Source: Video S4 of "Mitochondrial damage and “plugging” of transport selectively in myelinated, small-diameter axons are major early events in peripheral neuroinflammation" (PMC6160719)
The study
The authors use confocal microscopy in living, anaesthetised mice to examine mitochondria and their transport in saphenous nerve axons of different diameters. They compare control mice with mice that have experimental autoimmune neuritis (EAN), a model of Guillain-Barré syndrome induced by immunisation with peripheral nerve myelin and myelin peptides.

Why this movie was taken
It shows exposed saphenous nerve on the day of EAN onset, filmed 80 min after the nerve was exposed; an earlier movie was taken immediately after exposure. Mitochondria are labelled with TMRM, a dye that accumulates in mitochondria with a membrane potential; it is shown in grayscale to improve contrast. TMRM can also label mitochondria of Schwann and other cells. Yellow arrows mark two axons; the green arrow marks an axon between them, of larger diameter. Anterograde (towards the peripheral terminal) is to the right. Single panel; the printed clock runs 0 to 110, apparently seconds (about 2 s per frame). Scale bar 10 µm.

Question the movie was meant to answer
How are TMRM-labelled mitochondria distributed, and how do they move, in neighbouring axons of different diameter at this time point?

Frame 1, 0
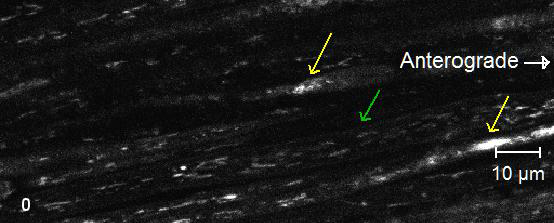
Axons of the saphenous nerve, running side by side in a living mouse, depend on mitochondria along their length for the ATP that drives ion pumps and transport. In resting saphenous axons most mitochondria stay stationary while a minority travel (PMC3876979), carried on microtubules by kinesin toward the terminal and by dynein toward the cell body. TMRM accumulates according to membrane potential, so its signal reports both where mitochondria lie and how well they are polarised. The movie can test whether axons of different calibre keep their polarised mitochondria and their traffic at EAN onset, 80 min after exposure.

At this moment polarised mitochondria are shared very differently between neighbours. The two yellow-arrowed axons, roughly 2 to 4 µm across, hold dense, strongly labelled patches in which single organelles are hard to separate. The larger axon between them, about 6 to 7 µm across, lies just beneath its arrow tip and holds many separate short rods, spread along its length and aligned with it, as in a normally supplied axon. The nearly unlabelled strip above that arrow lies outside its outline. Some bright signal could still belong to Schwann cells. One frame cannot show transport, nor whether disease or prolonged exposure caused the difference.

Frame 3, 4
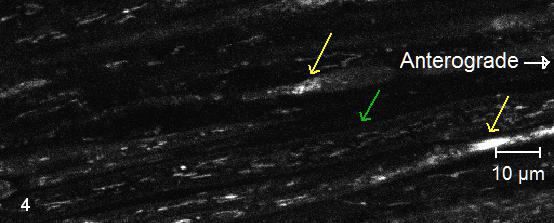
Most of the mitochondria that can be followed stay put over these 4 s, as expected for docked organelles. In resting saphenous axons the moving ones average only about 0.3 µm/s (PMC3876979), so a typical traveller would cover little more than 1 µm here, too little for transport to be excluded. One faint mitochondrion near the cell-body end of the larger axon does edge about 2 µm toward the terminal, the first candidate for a run, while the distinct rods and the bright spot in the same axon keep their places.

The dense TMRM-labelled patches in both yellow-arrowed axons hold their position and extent, so they are not compact cargoes being hauled along. Mitochondria could still be moving inside them, hidden by crowding and, in the brighter patch, by saturation. The larger axon keeps separate polarised rods beneath its arrow, so its supply is spread out where its thinner neighbours' is heaped.

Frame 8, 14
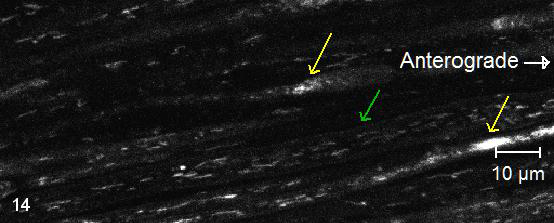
A few mitochondria are now travelling among a docked majority. Near the cell-body end of the larger axon, the faint organelle that had begun to edge forward covers nearly 4 µm more toward the terminal in these 10 s, about 0.37 µm/s, a speed that suits kinesin-driven transport. The long rods around it keep their places. In other neurons syntaphilin holds such mitochondria on microtubules, but stalled motors would look the same. Their TMRM signal persists, so mitochondria can be immobile while still polarised.

In the upper yellow-arrowed axon, the bright patch stays at the cell-body-side end of a wider, faintly and diffusely labelled stretch. The axon widens from about 2 µm at the patch to about 4 µm there, yet few distinct mitochondria lie inside. The stretch may be a swollen part of the axon with weakly polarised mitochondria or redistributed dye, though a Schwann cell could also produce it.

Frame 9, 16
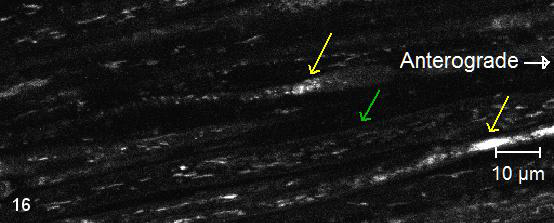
The mitochondria show no clear net transport, but a 2 s step allows only about 0.6 µm at the resting average, so this says little about traffic. Many organelles in the upper yellow-arrowed axon sharpen at once, which fits a slight shift in focus better than a change in membrane potential. The bright spot in the larger axon holds its place.

The refocusing is informative in the upper yellow-arrowed axon. On the cell-body side of its bright patch, a file of small, dot-like polarised mitochondria is now much easier to see, leading into the patch. This supports the patch being a crowded part of the axon's own mitochondrial population rather than a Schwann cell, though it does not prove it. The dots could be short, perhaps fragmented mitochondria, or longer ones cut by the optical section. The larger axon, in contrast, keeps mostly rod-like mitochondria.

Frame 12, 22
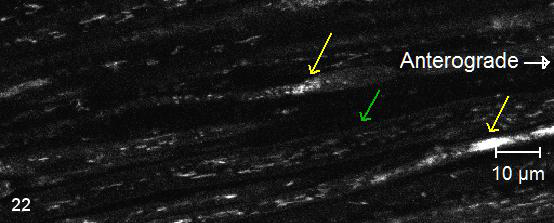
Anterograde traffic continues in both thin and thick axons. In the lower yellow-arrowed axon, a mitochondrion well behind the dense patch moves about 2 µm toward it in 6 s. In the larger axon another has started forward among the rods and also covers about 2 µm. In an unmarked thin fibre above it, a small mitochondrion has separated from the end of a docked rod and moves on by about 1 µm. These are close to the resting speed of about 0.3 µm/s. Both dense, polarised patches keep their positions.

The bright compact spot in the larger axon, steady until now, dims to about two thirds of its peak by clock 18 and to near background by 20, with no equally bright spot appearing farther along. A single mitochondrion could lose its potential this quickly, but it could equally have slipped out of the optical section. Neighbouring rods keep their signal, so whatever happened was confined to this organelle.

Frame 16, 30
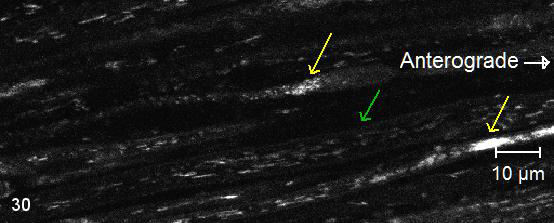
Mitochondria run toward the terminal in several axons at once. In the thin unmarked fibre, the small organelle that left its docked neighbour covers nearly 5 µm in these 8 s, about 0.6 µm/s. In the larger axon one advances about 4 µm past rods that stay docked, still some 14 µm short of the arrow. In the lower yellow-arrowed axon, the mitochondrion behind the patch gains another 2 µm or so. The runs share one direction, away from the cell body, as kinesin transport would give.

In the lower axon the saturated patch, the sparser bridge beyond it and the second bright segment toward the terminal keep their places, and no organelle can be followed across the bridge. Mitochondria are therefore still being brought toward a crowded region from which none is seen leaving, although saturation would hide movement inside. In the upper yellow-arrowed axon, the patch and the file of dots persist.

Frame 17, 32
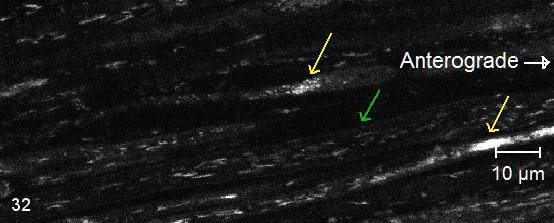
The mitochondrion travelling along the larger axon moves on by about 1 µm toward its arrow in this 2 s step, so the run continues without a visible pause. The rods beside it stay docked. In the thin unmarked fibre the fast small mitochondrion slows, advancing only about 0.5 µm. Runs that speed up and slow down are usual for motor-driven cargo.

In the lower yellow-arrowed axon, the saturated patch, the sparser bridge and the segment toward the terminal stay put. In the upper yellow-arrowed axon, the file of dots fades while the diffuse stretch beyond the patch keeps nearly the same signal. A loss confined to small, sharp organelles fits a slight movement of the living nerve, perhaps from breathing or pulse, better than a shared loss of potential.

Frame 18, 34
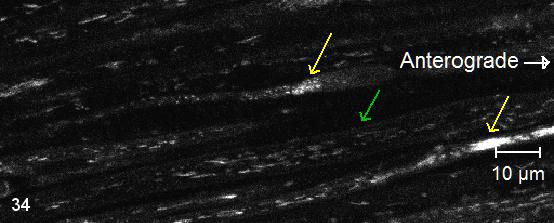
The mitochondrion in the larger axon keeps advancing, by another 1 to 1.5 µm toward the arrow, while the rods around it hold their places. The same axon therefore carries docked and moving polarised mitochondria side by side. In the thin unmarked fibre above, the small traveller creeps on by about half a micrometre.

In the lower yellow-arrowed axon, the saturated patch and the groups on either side of it remain in place. In the upper yellow-arrowed axon, the file of dots returns within 2 s, so those mitochondria had not depolarised. The diffuse stretch is marginally dimmer, by about 7%, no more than its usual flicker, and its outline is unchanged.

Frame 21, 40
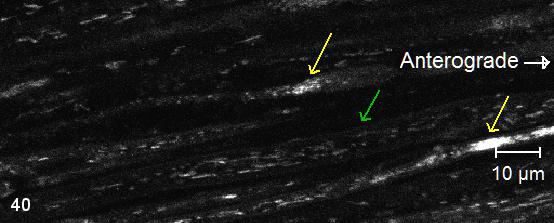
A mitochondrion in the lower yellow-arrowed axon sets off toward the dense patch, covering about 4 µm in 6 s, roughly 0.7 µm/s, as a bright segment that leaves the end of a docked rod. The larger axon's traveller advances another 2.5 to 3 µm, now about 9 µm short of the arrow. Both axon types are therefore still delivering mitochondria toward the terminal, while most rods keep the same ends and spacing.

Movement is not all one way. In the upper yellow-arrowed axon one dot in the file slips back toward the cell body by about 1 µm, and in the thin unmarked fibre another organelle moves back by a similar distance. Short reversals could be dynein-driven, or simple jostling. The dots stay punctate while the larger axon shows elongated mitochondria, which makes short or fragmented organelles in the thin axon more plausible, though axon tilt could contribute. Both dense patches persist.

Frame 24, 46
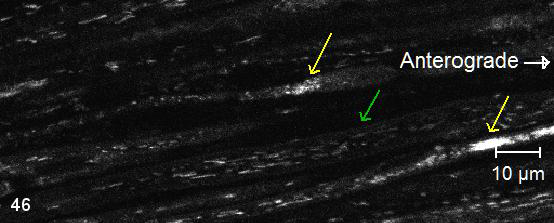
Anterograde delivery continues on both sides of the calibre divide. In the larger axon the travelling mitochondrion, bright enough now to stand out from the rods it passes, covers nearly 5 µm in 6 s, about 0.8 µm/s. In the lower yellow-arrowed axon the mitochondrion that set off earlier gains almost 4 µm more toward the patch. The saturated patch, the bridge and the terminal-side group keep their places.

In the fibre just below, a small mitochondrion looks compact, gains a tail about 4 µm long at clock 44 and is compact again by 46. A reversible change with a fixed bright point fits tilting through the optical section better than growth or a transport run.

In the upper yellow-arrowed axon, the file of dots is sharp again while the diffuse stretch shows the same tapering outline, 15 to 20 µm long. That makes a bounded compartment likelier than out-of-focus haze: probably part of the axon with few distinct polarised mitochondria, although a Schwann cell is still possible.

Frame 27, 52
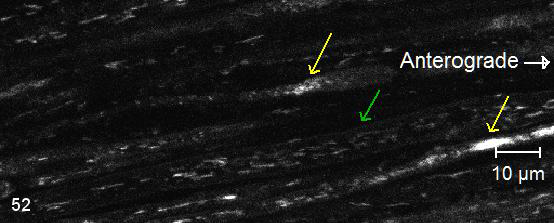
The mitochondrion running along the larger axon reaches the region beneath its arrow, after another 3 to 3.5 µm in these 6 s. It has now covered about 18 to 20 µm since clock 12, so long-range anterograde transport works in this axon, at about 0.5 µm/s. In the lower yellow-arrowed axon the travelling mitochondrion moves about 3 µm toward the patch and merges with a docked group, where it is harder to follow.

A rod in a fibre near the lower yellow-arrowed axon, dimmer at clock 46 than earlier in the movie, is back to its former brightness by 52 without travelling. TMRM would brighten like this if potential recovered, but the file of dots in the upper axon fades between clocks 50 and 52, so small movements through the optical section are likelier.

The upper axon's patch and tapering stretch outlast the fading dots, and the lower patch persists.

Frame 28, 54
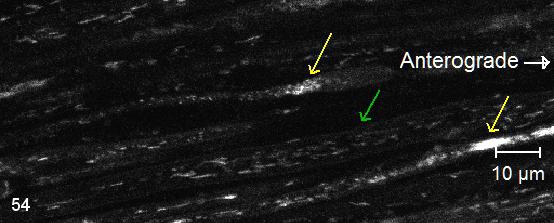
The travelling mitochondrion in the larger axon passes just beneath the arrow tip, gaining about another 1 µm in this 2 s step. The axon marked for its larger calibre thus shows both docked rods and a polarised organelle in transit at its arrow. Neighbouring rods hold their positions.

Near the cell-body end of the imaged fibres, polarised rods about 2 µm long stay anchored while fainter organelles beside them fade into grain or look broken in two. Fission or depolarisation could look like this, but nothing separates or travels, and tilting through the optical section explains both better.

In the upper yellow-arrowed axon, the file of dots sharpens again, so its fading at clock 52 was not a lasting loss of potential. Both dense patches persist.

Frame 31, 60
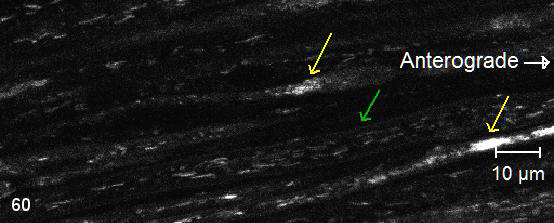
A small mitochondrion in the thin unmarked fibre between the upper yellow-arrowed axon and the larger axon begins a clear anterograde run, covering nearly 4 µm in 6 s, about 0.6 µm/s, past neighbours that do not move. In the larger axon the long-distance traveller slows beneath the arrow, gaining only 1 to 1.5 µm, so it may be stopping there. Deeper in the same axon another mitochondrion glides about 2.7 µm along its lower edge. Transport is therefore selective: within one fibre some organelles travel, some pause and most stay docked.

The lower yellow-arrowed axon's saturated patch, bridge and terminal-side group hold their places. Mitochondria behind the patch creep toward it by about 1 µm, slower than before. A minute has brought no visible relocation of either patch, although traffic inside saturated areas remains hidden. The upper axon's file of dots blurs again as its patch and diffuse stretch persist.

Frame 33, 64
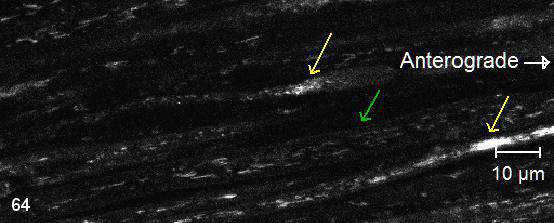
The larger axon shows a hand-over between pausing and running mitochondria. The organelle that crossed beneath the arrow stands still over these 4 s, while another, just beyond it, advances about 3.5 µm toward the terminal, close to 0.9 µm/s. They could be two neighbours, or parts of one that divided; the frames do not show the separation. In the thin unmarked fibre, the small mitochondrion keeps running and gains nearly 3 µm.

In the upper yellow-arrowed axon the file of dots sharpens again, and one dot moves nearly 2 µm toward the patch, reversing the backward drift seen in this part of the file earlier. These small organelles are therefore not all docked. The diffuse stretch shows a blunt terminal-side end. A locally widened axon remains plausible, but a Schwann cell body, with mitochondria gathered beside its long nucleus, could look similar. The lower axon's saturated patch keeps its place.

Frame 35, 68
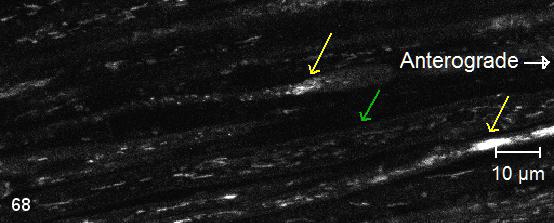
Transport toward the terminal continues over these 4 s. In the larger axon the mitochondrion beyond the arrow gains about 3 µm, and in the thin unmarked fibre the small runner another 1.6 µm. In the lower yellow-arrowed axon one mitochondrion advances about 1.5 µm toward the dense patch, and in the upper one a dot moves about 1 µm toward its patch, so both accumulations still lie downstream of moving organelles.

In the fibre just below the lower axon, the compact mitochondrion again shows a tail about 4 µm long toward the terminal, with a fainter thread on the other side, while its bright point stays put. A similar tail came and went around clock 44, so a long organelle levelling into the optical section is likelier than one pulled out by motors. In the larger axon a thin rod likewise appears along its whole length by clock 68. This tempers the idea that compact spots are always short mitochondria.

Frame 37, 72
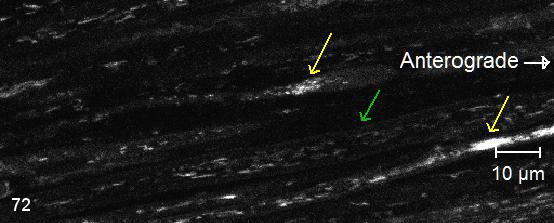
Small mitochondria keep travelling in the thinner fibres. The runner in the unmarked thin fibre gains about 2 µm in 4 s and nears the point where that fibre leaves the optical section. Farther back, another advances about 1.4 µm. In the upper yellow-arrowed axon, far behind its patch, a dot moves about 1 µm toward the terminal. The larger axon's distal traveller slows, gaining only about 1.6 µm.

Near the cell-body end, mitochondria also form curved, hook-like shapes about 2 to 3 µm across that bend across the fibre direction: two small arcs at clock 68 and an S-like curl by 72, in the same place. Axonal mitochondria usually lie along microtubules, so these may belong to a Schwann or other non-axonal cell, although a coiled or swollen axonal mitochondrion is possible.

In the fibre below the lower yellow-arrowed axon, the tail has mostly faded, which again favours tilt. Both dense patches persist.

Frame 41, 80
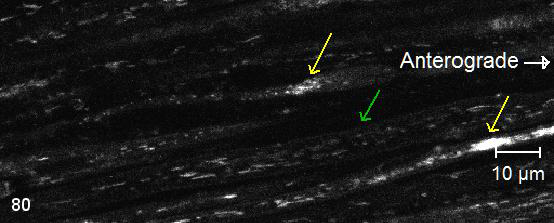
A bright, compact mitochondrion in the larger axon moves back toward the cell body, the clearest retrograde run so far. It shifts by more than 1 µm between clocks 78 and 80, and a fainter trace suggests 3 to 4 µm since 72. Dynein would be the expected motor. Nearby in the same axon others still go forward, one by about 3 µm, so both directions are served in one fibre.

Anterograde runs are brisk elsewhere: about 5 µm in 8 s in the thin unmarked fibre and 3 to 4 µm for two mitochondria behind the lower yellow-arrowed axon's patch. The saturated patch itself, the bridge and the terminal-side group do not visibly redistribute.

In the larger axon a slender, slightly bowed mitochondrion about 6 µm long stays docked, so long organelles survive there and any fragmentation is not shared by the whole nerve. The upper axon's diffuse stretch changes by only about 5%, within its usual flicker.

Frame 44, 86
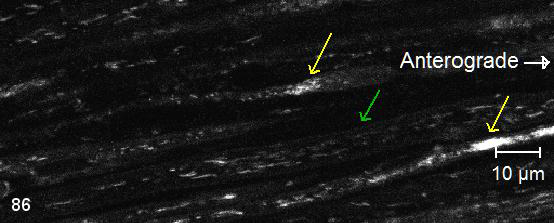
The retrograde mitochondrion in the larger axon slows, moving about 1 µm more toward the cell body in 6 s, while a smaller spot stays behind where it came from. In the thin unmarked fibre an anterograde runner gains nearly 3 µm, and in the lower yellow-arrowed axon mitochondria behind the patch advance about 2 µm. Delivery toward the accumulation therefore continues, though none of these organelles can be followed into the saturated core.

In the upper yellow-arrowed axon the patch stays at the cell-body-side end of the diffuse stretch, whose signal and tapering outline remain steady. No mitochondrion can be followed from the patch into it, as if onward movement were blocked or very slow there, whether this is a widened part of the axon or part of another cell. The slender mitochondrion in the larger axon also holds its place.

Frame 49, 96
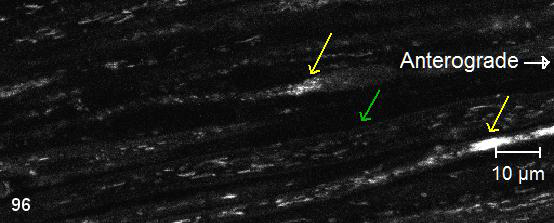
Mitochondria behind the lower yellow-arrowed axon's patch keep advancing: one covers about 3 µm in 10 s, and another appears to cover 4 to 5 µm, both toward the crowded region. The bridge beyond the saturated patch, only about 5 µm long, shows no crossing organelle, and its grain merely fluctuates. Arrival is thus visible but exit is not, the pattern expected where transport stalls locally, although saturation could hide what happens inside.

In the larger axon a mitochondrion near the cell-body end leaves the tip of a docked rod and moves nearly 3 µm forward, while the retrograde one creeps only about 1 µm and is nearly stopped. In the upper yellow-arrowed axon a dot far behind the patch gains nearly 3 µm.

Laser light can depolarise TMRM-loaded mitochondria, but signal in the larger axon and across the field has fallen by only about 1% since the start, so progressive light damage is unlikely to explain the patches or the pauses.

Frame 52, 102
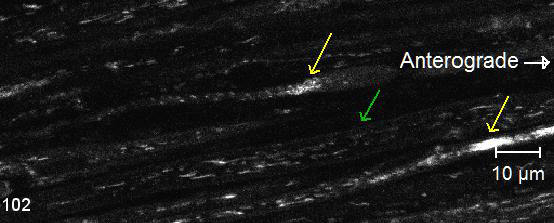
Near the cell-body end, transport and docking go on together. In the larger axon the mitochondrion that left the tip of a docked rod advances about 3 µm in these 6 s, stretched along the axon as it goes, at roughly 0.5 µm/s. In the upper yellow-arrowed axon a dot well behind the patch moves nearly 2 µm toward it, and in the lower one another gains about 2 µm.

Elsewhere at this end, a rod about 2 µm long keeps both ends in place. Just below it, a compact spot stretches into an oblique streak about 2 to 3 µm long, slanting across the fibres while its bright part stays put. That fits a bent mitochondrion, or two neighbours, tilting into the optical section better than transport. A curved, labelled outline about 3 µm across persists nearby; because it also bends across the fibre direction, it probably belongs to a Schwann or other non-axonal cell.

Both yellow-arrowed axons keep their dense patches.

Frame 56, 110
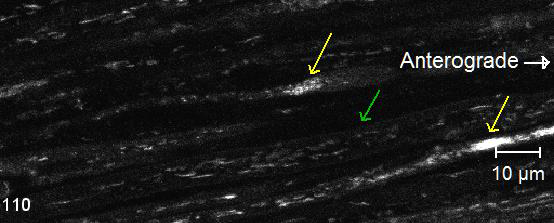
Anterograde movement continues to the last frames. A bright dot in the thin unmarked fibre gains about 2 µm in 8 s, passing close to a neighbour that stays put, and a dot far behind the upper yellow-arrowed axon's patch moves another 2 µm. The larger axon's retrograde mitochondrion has stopped. Near the cell-body end, the oblique streak of clock 102 shrinks to its bright end without travelling, so that one was not a run. The upper axon's file of dots blurs again by 110, while both patches and the diffuse stretch remain.

Over the full 110 s, polarised mitochondria have been moving in all the axons compared here, mostly toward the terminal and at about 0.1 to 0.9 µm/s, against a docked majority. What differs is distribution: the two thinner axons hold fixed, dense accumulations that mitochondria approach from the cell-body side, whereas the larger axon keeps separate rods along its length and lets cargo pass beneath its arrow. This movie alone cannot separate EAN from prolonged exposure as the cause.

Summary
Axons depend on mitochondria for local ATP: kinesin and dynein carry some along microtubules, while most stay docked. TMRM shows only those that keep a membrane potential. From clock 0 to 110, polarised mitochondria stayed heaped in dense patches in both yellow-arrowed axons, which are about 2 to 4 µm across. The larger axon between them, about 6 to 7 µm across, held separate rods spread along its length. Neither patch relocated, although the lower one's saturated area grew by about a fifth, mostly in the first 50 s, which could reflect arrivals or a small focus change.

Most mitochondria stayed docked, but transport was working. In the larger axon one ran about 21 µm toward the terminal from clock 12 to 58, at about 0.5 µm/s, passed beneath the arrow and paused; another moved back toward the cell body around 78 to 86. In the lower axon several advanced toward the patch (34–52 and 80–106), and in the upper one dots moved both ways (24–68) with a slow forward run later (66–108). A thin unmarked fibre carried fast small runners (22–30 and 54–74). In resting saphenous axons the average is about 0.3 µm/s (PMC3876979). Some spots and rods also brightened, faded or changed length in place, which fits slight nerve movement better than cycles of depolarisation.

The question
The movie answers the question well for these axons. Distribution is clear: the two thinner axons have focal accumulations, while the larger axon has an even, rod-like population (clocks 0, 54 and 110). Movement is also clear: a minority of mitochondria travel, mainly anterograde, in thin and thick axons alike. Organelles approach the accumulations from the cell-body side, but none could be followed through a patch or out beyond it; saturation would hide movement inside. Three axons cannot establish a rule about diameter. In the earlier movie of the same field, made just after exposure, the accumulations were already present, so the exposure of these 80 min did not start them, but without a control nerve EAN cannot be proved as their cause.

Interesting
1. In the lower axon the dense patch reaches about 8 µm farther toward the cell body than in the earlier movie, on the side from which mitochondria arrive. It may be growing as transport stalls. Confidence is moderate, because focus and display could differ. Repeated z-stacks of the same axon, with photoactivated mitochondria upstream, would show whether arrivals are retained.

2. The upper axon's patch borders a bounded, tapering stretch about 4 µm wide with few distinct mitochondria. It could be a widened part of the axon, perhaps narrowing toward a node of Ranvier, or a Schwann cell body beside its nucleus. I am confident it is bounded, not of its identity. Axonal, nodal and Schwann markers imaged in depth would decide.

3. Dot-like mitochondria line up in the upper axon, while the larger axon holds rods, including a slender one about 6 µm long (78). Fragmentation may therefore accompany accumulation in thin axons. Confidence is low, because tilt shortens organelles. Fast z-stacks with a potential-independent mitochondrial label, or serial electron microscopy, would test it.

